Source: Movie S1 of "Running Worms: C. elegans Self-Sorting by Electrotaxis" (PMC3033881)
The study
The authors place adult C. elegans on a flat agar gel in a DNA-electrophoresis box, apply a voltage (typically 120 V across the box), and film and track their crawling, comparing wild type, mutants and ages.

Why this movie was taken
It shows a group of worms on the gel during a short run with the field on. Single panel, no fluorescent marker: monochrome camera with ring-light illumination, worms bright on dark gel. Identification is unsure: the S1 caption mentions 14 worms with trajectories and red circles at the starting positions, but the two frames seen show neither circles nor tracks, and more than 14 worms of differing size. The file may instead be Movie S4, a mix of 15 wild-type and 15 dbl-1 mutants (dbl-1 are smaller; field of view about 5 cm, about 4 min). The paper's experiments were recorded at 1 frame per second; no clock or scale bar is visible. An adult is about 1 mm long. The field direction in the image is not stated.

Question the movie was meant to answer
How do the worms move across the gel while the field is applied, and does movement differ between individuals?

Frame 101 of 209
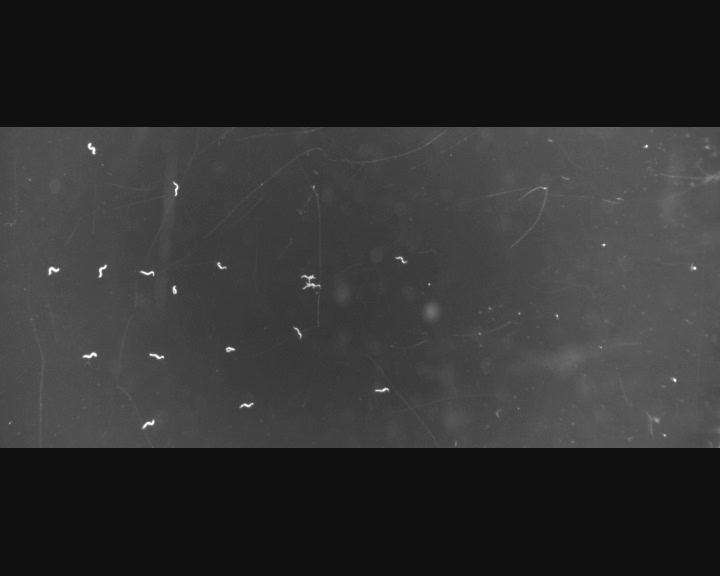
Adult C. elegans crawl on their sides across the gel by passing dorsoventral bends along the body. Excitatory cholinergic motor neurons contract muscle on one side while GABAergic neurons relax the other, and the pressurised body and cuticle turn those bends into thrust. Interneurons select forward or reverse crawling, and deep bends reorient the animal. In other work, worms in a field sense it through amphid neurons in the head and steer toward the negative pole, at wider angles to the field axis when the field is strong (PMC4801214). The experiment asks whether the field gives these worms a common heading and whether individuals differ in speed. The opening title card presents this as the general electrotaxis run, separate from the movie that mixes wild type with the smaller dbl-1 mutants, so a genotype mix is not expected here.

Here, in the first image of worms, right after that card, 18 of them are scattered over one half of the gel. Most hold the shallow S or W shape of a crawling animal, and many lie near the same long axis, consistent with a shared heading, although others lie across it. A few are tightly bent or looped, probably turning, and three touch in a cluster, where their collision may slow them. Apparent size varies, but posture and lighting contribute. A single still cannot show direction or speed, and heads cannot be told from tails.

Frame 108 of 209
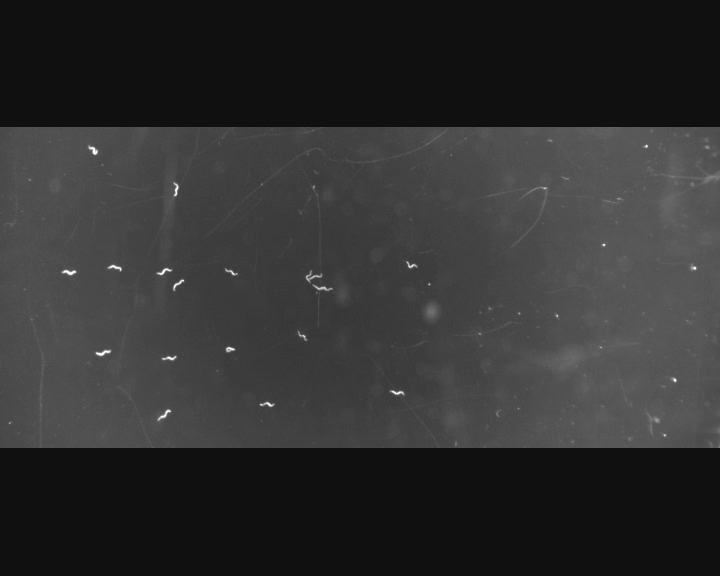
Most of the worms are crawling the same way, from the crowded half toward the emptier half. Many advance roughly a body length, and their bends change phase as they go, as expected of propelling waves. A tightly looped worm stays in place, as do the extended worm lying across the common heading and, nearly, the bent one beyond it. This argues against the field simply dragging bodies along, and favours active steering, probably toward the negative pole.

Two worms reorient. One crosswise worm bends its leading end into the shared heading and its body follows; a nearby folded worm opens and straightens obliquely toward it. Sensory signals from the head probably bias motor neurons driving dorsal and ventral muscle, although no unexposed control is shown.

Individuals differ: the fastest covers more than a body length, while others manage less. In the cluster, one worm pulls ahead as the contacts loosen. Crowding and turning affect progress, so speed alone cannot reveal genotype.

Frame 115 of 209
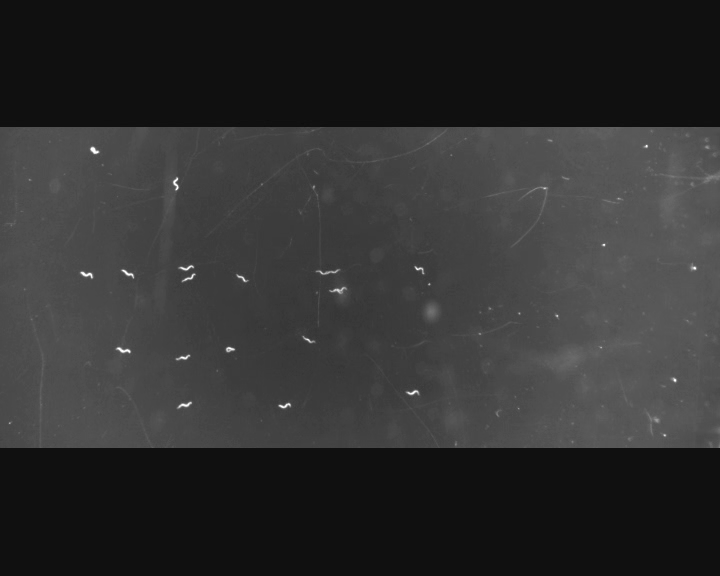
Most worms sustain the shared heading, which suggests that the bias acts on steering continuously. Free crawlers again cover roughly half to a little over one body length, their bends shifting along the body. A worm that was oblique at the edge of the group swings its body into the common axis while advancing as far as the fastest, so it corrects course without stopping or reversing. Others travel obliquely to either side, as known for worms crawling at an angle to a field.

In the cluster, the angled pair straightens until the two worms lie nearly end to end, while the third moves on alone with a deep bend.

The crosswise worm, nearly stationary earlier, deepens its bends and slides along its own axis by about a third of a body length, across the group's heading. Until then it had been edging very slightly the opposite way, so its motor circuit has probably switched between forward and reverse, although the head cannot be identified yet. The looped worm stays put and the folded one tightens, so these probably are not propagating effective waves. Some slimmer-looking worms advance least, but uneven lighting prevents judging size from appearance.

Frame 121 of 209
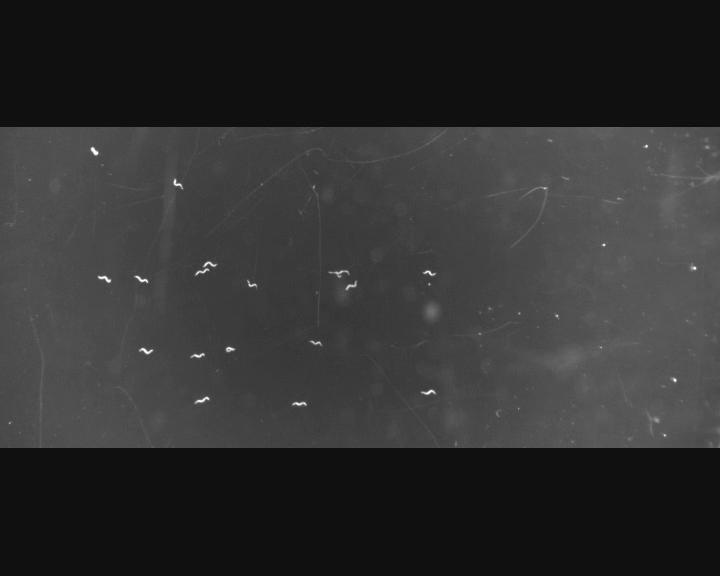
A reversal followed by a turn is clearest now in the crosswise worm. The end that trailed while the animal slid along its own axis now bends round, curls the body into a C and extends along the shared direction as the leading end. If that end is the head, the preceding slide of about a third of a body length was backing, after which sustained contraction on one side made the turn. In other work short reversals commonly end in a bend to a new course (PMC3614513). The trailing body has yet to follow. A hooked worm at the front of the group also opens into a shallow wave along the common axis.

Two neighbours side by side show individual variation well: one advances well over a body length, nearly twice as far as the other. They share almost the same local conditions, so intrinsic vigour, age, size or genotype could contribute, though brief contact might too. In the end-to-end pair, the follower gains on its leader until their bodies overlap.

The deeply bent worm that left the cluster crawls on. The looped and folded worms still make no progress.

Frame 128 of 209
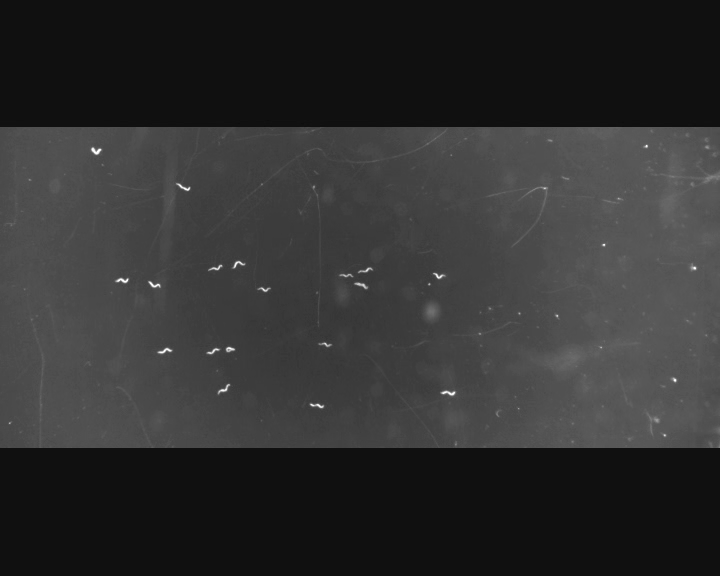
The difference in vigour between the side-by-side neighbours persists after they separate: the faster worm covers nearly two body lengths, again about twice its neighbour's progress. Passing contact therefore cannot be the main cause, and a difference in wave frequency or thrust per wave is more likely, whether from age, size or genotype.

The crosswise worm completes its reorientation. Its trailing body follows the leading end early on, and the animal straightens obliquely toward the common heading, though it has gained little ground so far. Steering and propulsion can thus be out of step. Another worm advances quickly while its path swings further off-axis, so the shared bias tolerates individual angles.

The overlapping pair resolves into two separate crawlers, without my being able to tell whether the follower passed. The folded worm opens into a V almost in place, so its muscles still bend without effective thrust. The looped worm remains unchanged as a crawler comes up close behind it.

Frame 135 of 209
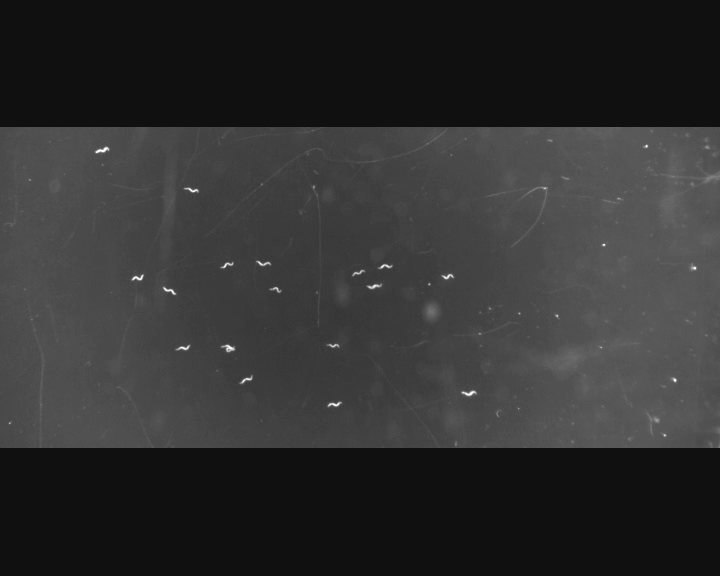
Propulsion recovers in the folded worm. Its V gives way to a shallow wave, and it advances about half a body length along the shared heading. Its earlier stalling was therefore not fixed paralysis; its motor circuit probably left a prolonged turn and resumed coordinated forward waves. The once-crosswise worm likewise levels out and gains about half a body length, so propulsion follows reorientation in both.

The faster of the two former neighbours covers about one and a half body lengths, a little less than before but again about twice the other's progress. Its bends change phase repeatedly, which suggests that high wave frequency contributes to its speed, although the images come too far apart to follow single waves in the fastest worms. The fast off-axis worm keeps its pace while its body swings back toward the axis, a sign of continuing course correction.

The crawler behind the looped worm reaches it and slides alongside and partly over it, still gaining about a body length. This brief contact does not halt it, weakening my earlier suggestion that collisions slow worms. The looped worm neither uncoils nor moves on.

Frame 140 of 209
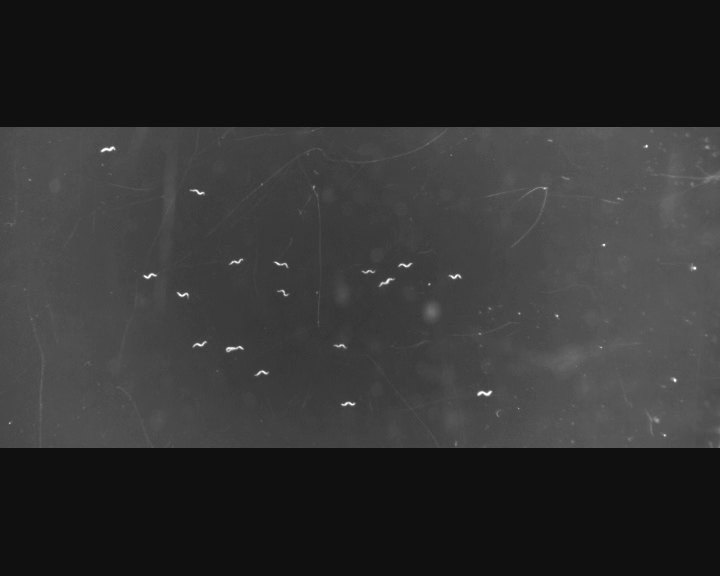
Forward crawling continues without a visible reversal, so the motor circuits of the free worms appear to stay in their forward state, with the field probably biasing heading rather than triggering repeated turns. Over this slightly shorter interval, the slowest free worms gain a little under half a body length and the fastest a little more than one. At least two fast worms move about twice as far as slower ones nearby, so the difference in vigour is not confined to one pair. Their bends reverse phase as they advance, consistent with strong propagating waves.

Small steering corrections ride on this gait: one worm angles steeply off-axis, then levels into a shallow arch without slowing appreciably, whereas another tilts away and keeps that angle.

At the looped worm, the crawler threads across the body until its leading end emerges beyond, its rear probably still overlapping. It gains perhaps half a body length, so contact may cost some speed but does not block it. The loop itself stays closed and in place.

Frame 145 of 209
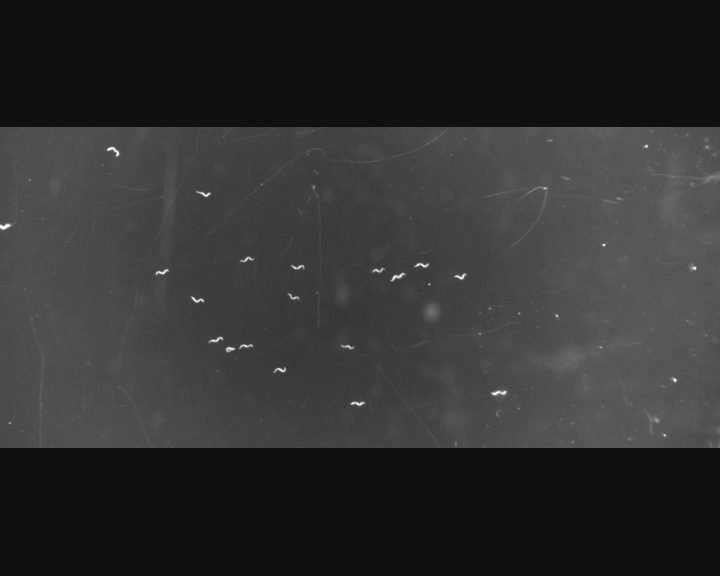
Most worms remain in forward crawling and hold the shared heading, but one worm far from the others begins a deep turn. Its leading end bends progressively off the common axis until the body forms a hook, and its advance falls to about a third of a body length. No clear backing precedes this, so strong one-sided muscle contraction is probably turning it directly. With no neighbour nearby, contact cannot be the trigger.

The crawler crossing the looped worm breaks free and continues in a normal wave, having gained roughly half a body length. The loop stays coiled in place, so being crossed neither dislodged it nor restarted its crawling.

Among free worms, progress ranges from about a third of a body length to slightly more than one. Slow and fast individuals both keep clear waves, and in each the rear follows the wavy path its front has made, so differences probably lie in wave frequency more than in slip. A newcomer crawls into view along the same heading, so the bias extends beyond this group.

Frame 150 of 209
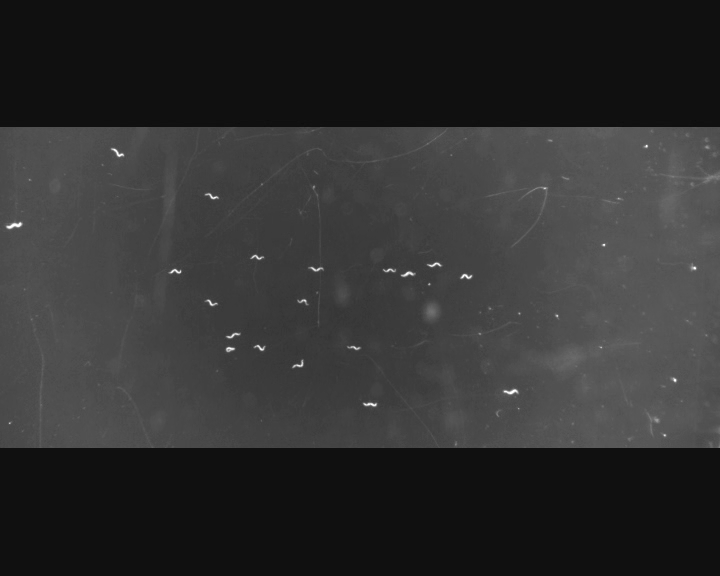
The isolated worm turns by carrying its bend backward along the body. The hook at its leading end opens and the trailing body follows into a straighter, oblique posture, with only about a third of a body length gained. No backing is visible, but the new heading is further off the common axis, so this turn is not yet a correction.

The worm that crossed the looped animal now gains nearly a body length, roughly twice its previous progress, so contact probably slowed it mechanically and reversibly. Another crawler passes beside the loop without slowing, while the looped worm stays put.

The fastest worms gain slightly over a body length and the slowest under half. One of the fastest holds shallow waves until its leading end suddenly bends steeply sideways; this may be a wide head swing or the start of a turn. The newcomer, now fully in view, looks large but is not the fastest, so apparent size does not simply predict speed, though brighter lighting may exaggerate its size.

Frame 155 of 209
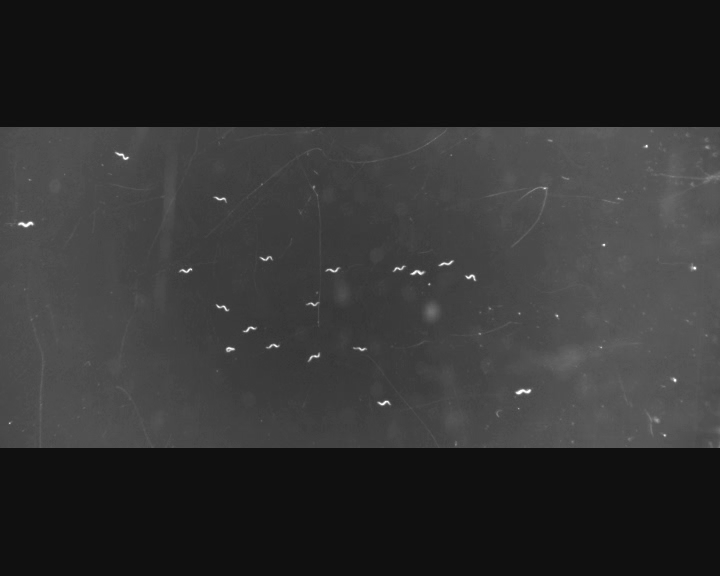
The sharply bent fast worm shows how steering and propulsion can overlap. Its sideways bend quickly gives way to an arch and then an oblique S-shaped wave, while the animal still gains slightly more than a body length. Its path shifts off the common axis, so this was probably a steering bend superimposed on forward waves rather than a stop-and-turn. The crawler beside the looped worm also pulls away obliquely at high speed, so angled headings need not cost propulsion.

The leading worm of the front group makes only about a third of a body length, bending its front end sideways, while the worm behind narrows the gap. With no contact between them, its slowness probably reflects its own gait, most likely slow waves, since its body follows its own track without obvious slip. The isolated worm remains oblique and slow, though waves continue along its body, so its recent turn has not yet led to realignment. The looped worm stays coiled, still without effective propulsion, while the others keep advancing without visible reversals.

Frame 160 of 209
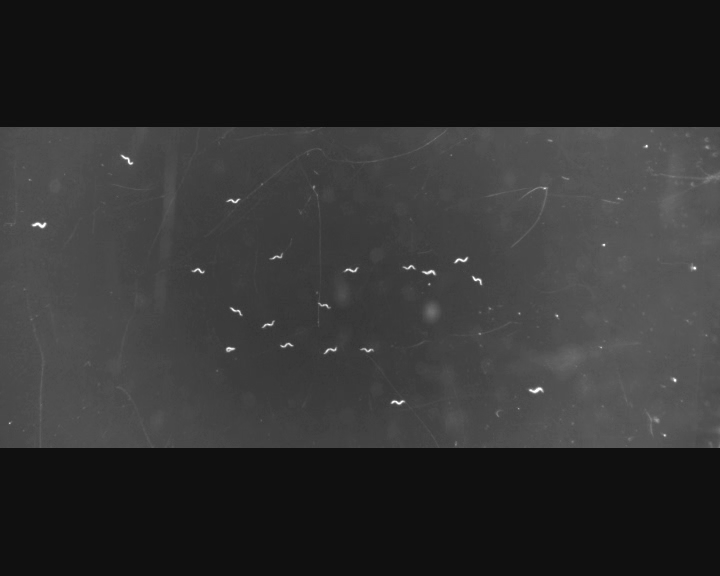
Undulation itself swings a worm's apparent orientation, so steering is better read from its path than from one posture. Beyond the looped worm, two crawlers look oblique, flatten midway and look oblique again, yet each keeps advancing on a steady, slightly angled course. Some brief tilts I called course corrections were therefore probably just wave phases. The fast worm that bent steeply differs: it flattens from a steep S toward the common axis while gaining more than a body length, although its path stays angled.

Wave frequency probably still underlies much of the speed difference. A fast central worm passes through clearly different bend patterns and covers over a body length, whereas a slow crawler in the lower group changes shape little and gains under half.

The front leader's sideways bend opens into an oblique posture, but it stays slow and its follower draws nearly level, off to one side. The isolated worm also keeps a steep, slow course, and the looped worm remains coiled in place.

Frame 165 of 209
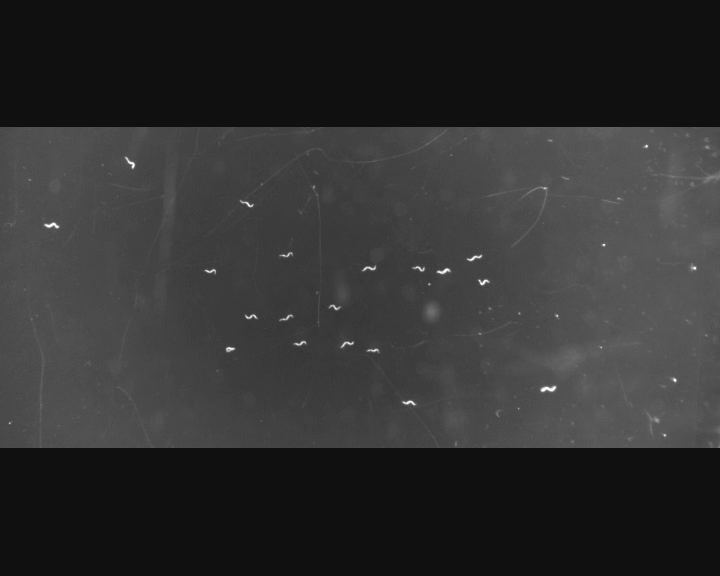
The worms' steering seems to set a common axis while tolerating angles to either side of it. Two fast crawlers near the looped worm show this: one slants to one side and the other to the opposite side, so their paths bring them almost into line, one behind the other, with each gaining about a body length or more. In other work, worms in a field crawl at such angles (PMC4801214), but an undefined field direction here prevents measuring them.

Apparent bulk is a poor guide to speed. Slim-looking central worms gain slightly over a body length, outpacing the large newcomer and the large worm farthest ahead. Yet the fastest of the central worms is slightly longer than either of those two, which bright lighting makes look broad, so body length may still matter. A slow worm in the lower group, among the shortest here, covers under half a length, and a fast crawler closes on it.

The front leader levels its oblique body into compact, deep bends but still gains only about half a length, so realignment alone does not restore speed. The isolated worm curls its leading end further off-axis and barely advances. The looped worm remains coiled.

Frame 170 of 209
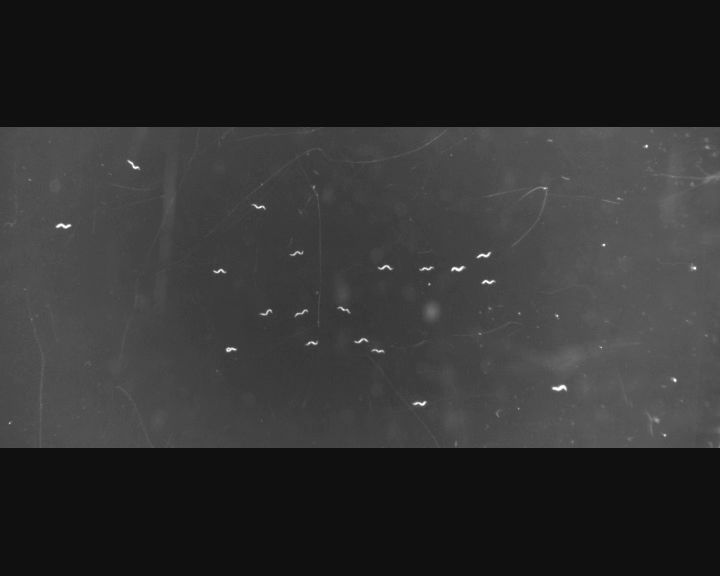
The worms keep their forward gait, and a fast crawler can approach a slower one without either visibly reacting. In the lower group, a worm gaining about a body length closes on a slow one that gains well under half, until they lie close together on slightly offset tracks. The slow worm was lagging while the gap was wide, so crowding probably does not explain its low speed. Nearby, a central worm gains slightly over a body length while the one ahead manages about half.

The two fast crawlers that had converged near the looped worm's track now advance at equal speed and slant toward the same side. Since their paths shift as well as their postures, one has probably changed its angle to the field mid-run.

The front leader opens its compact bends into a shallower wave yet gains under half a length, so its deep bends alone probably did not limit it. The isolated worm's curled leading end straightens, but it stays oblique and slow, so that curl was probably a transient head bend. The looped worm moves by itself for the first time: its free end slides out of the coil, so its muscles can contract, although it makes no progress.

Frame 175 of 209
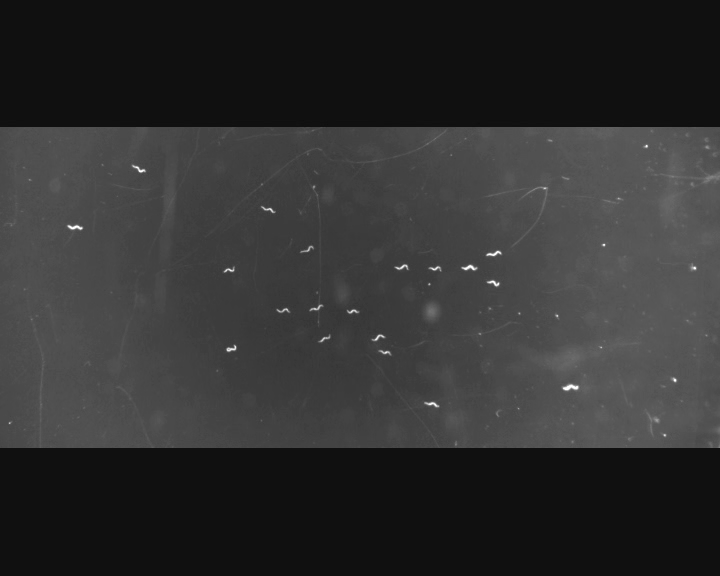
Individual vigour keeps reordering the worms within their shared heading. In the lower group, the fast crawler gains slightly over a body length and draws almost alongside the slow worm, which manages about half. The fast worm's leading end curls away and its body then arches obliquely, but they were already on offset tracks, so this is probably an ordinary undulation or steering bend rather than avoidance. Its speed does not fall, so proximity without contact carries no obvious cost.

The front leader again loses ground. Its leading end hooks sideways, its bends deepen and it gains only about a third of a body length, while its follower draws level. The rear still follows the bends its front has made, so slow passage of waves along the body, rather than slip on the gel, probably holds it back.

The isolated worm flattens somewhat toward the common axis and gains nearly half a length, perhaps the start of realignment. The looped worm stays coiled, but its free end now swings sideways, so its muscles contract without producing thrust.

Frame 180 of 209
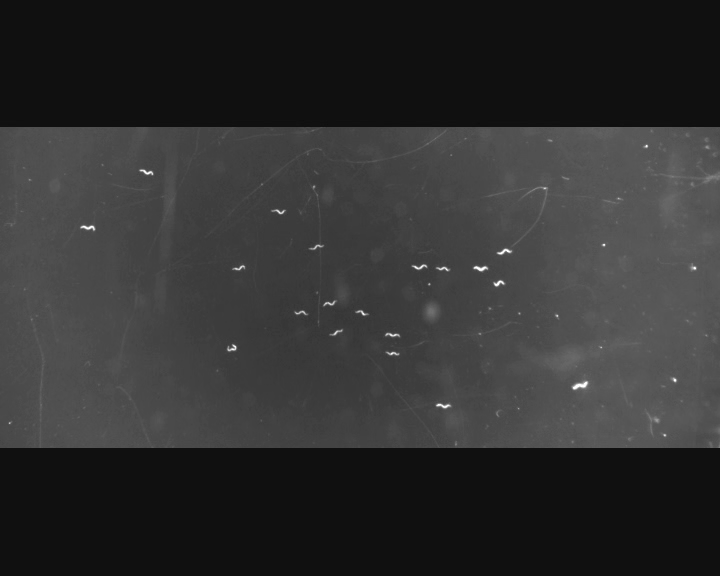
The worms' undulation and heading continue, and differences in propulsion keep reordering them. In the lower group the fast crawler, gaining about a body length, is now level with its slow neighbour, which manages about half. Its oblique arch flattens into an ordinary wave without loss of speed. The gap between their tracks widens slightly, so a small steering effect cannot be excluded, but nothing resembles an escape response. Farther ahead, another fast worm closes on a slower one directly in front.

The front leader is overtaken by its follower. Its sideways bend becomes a V and then a compact S, yet it gains under half a length. Its motor circuit is still bending the body and the rear keeps to the path of the front, so slow waves probably limit it more than immobility or slip.

The isolated worm flattens further but gains only about half a length, so realignment has not restored its speed. The looped worm's free end curls inward, again bending without travel.

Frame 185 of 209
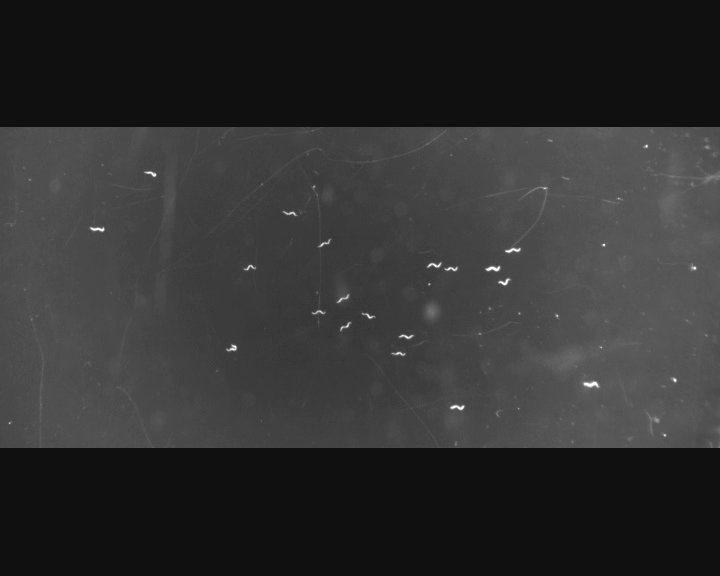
The lower-group worms complete an overtaking driven by different propulsion, not by one reacting to the other. The faster gains nearly a body length while its former side-by-side neighbour gains about a third to a half, and the gap between their tracks no longer widens. That weakens my suggestion of a small steering effect from proximity. A slim central worm passes through changing bend phases and covers slightly more than a body length, while others nearby manage half.

Steering remains individual around the common axis: two central worms steepen their slant to one side and move along it, whereas the worm just ahead slants the opposite way at about half a length.

The former front leader turns its compact S into a lopsided V and gains only about a third of a length, as another worm closes from behind. The isolated worm lies flatter, yet its leading end hooks off-axis again and its advance drops to about a quarter of a length, so its apparent realignment has not become effective crawling. The looped worm remains coiled in place.

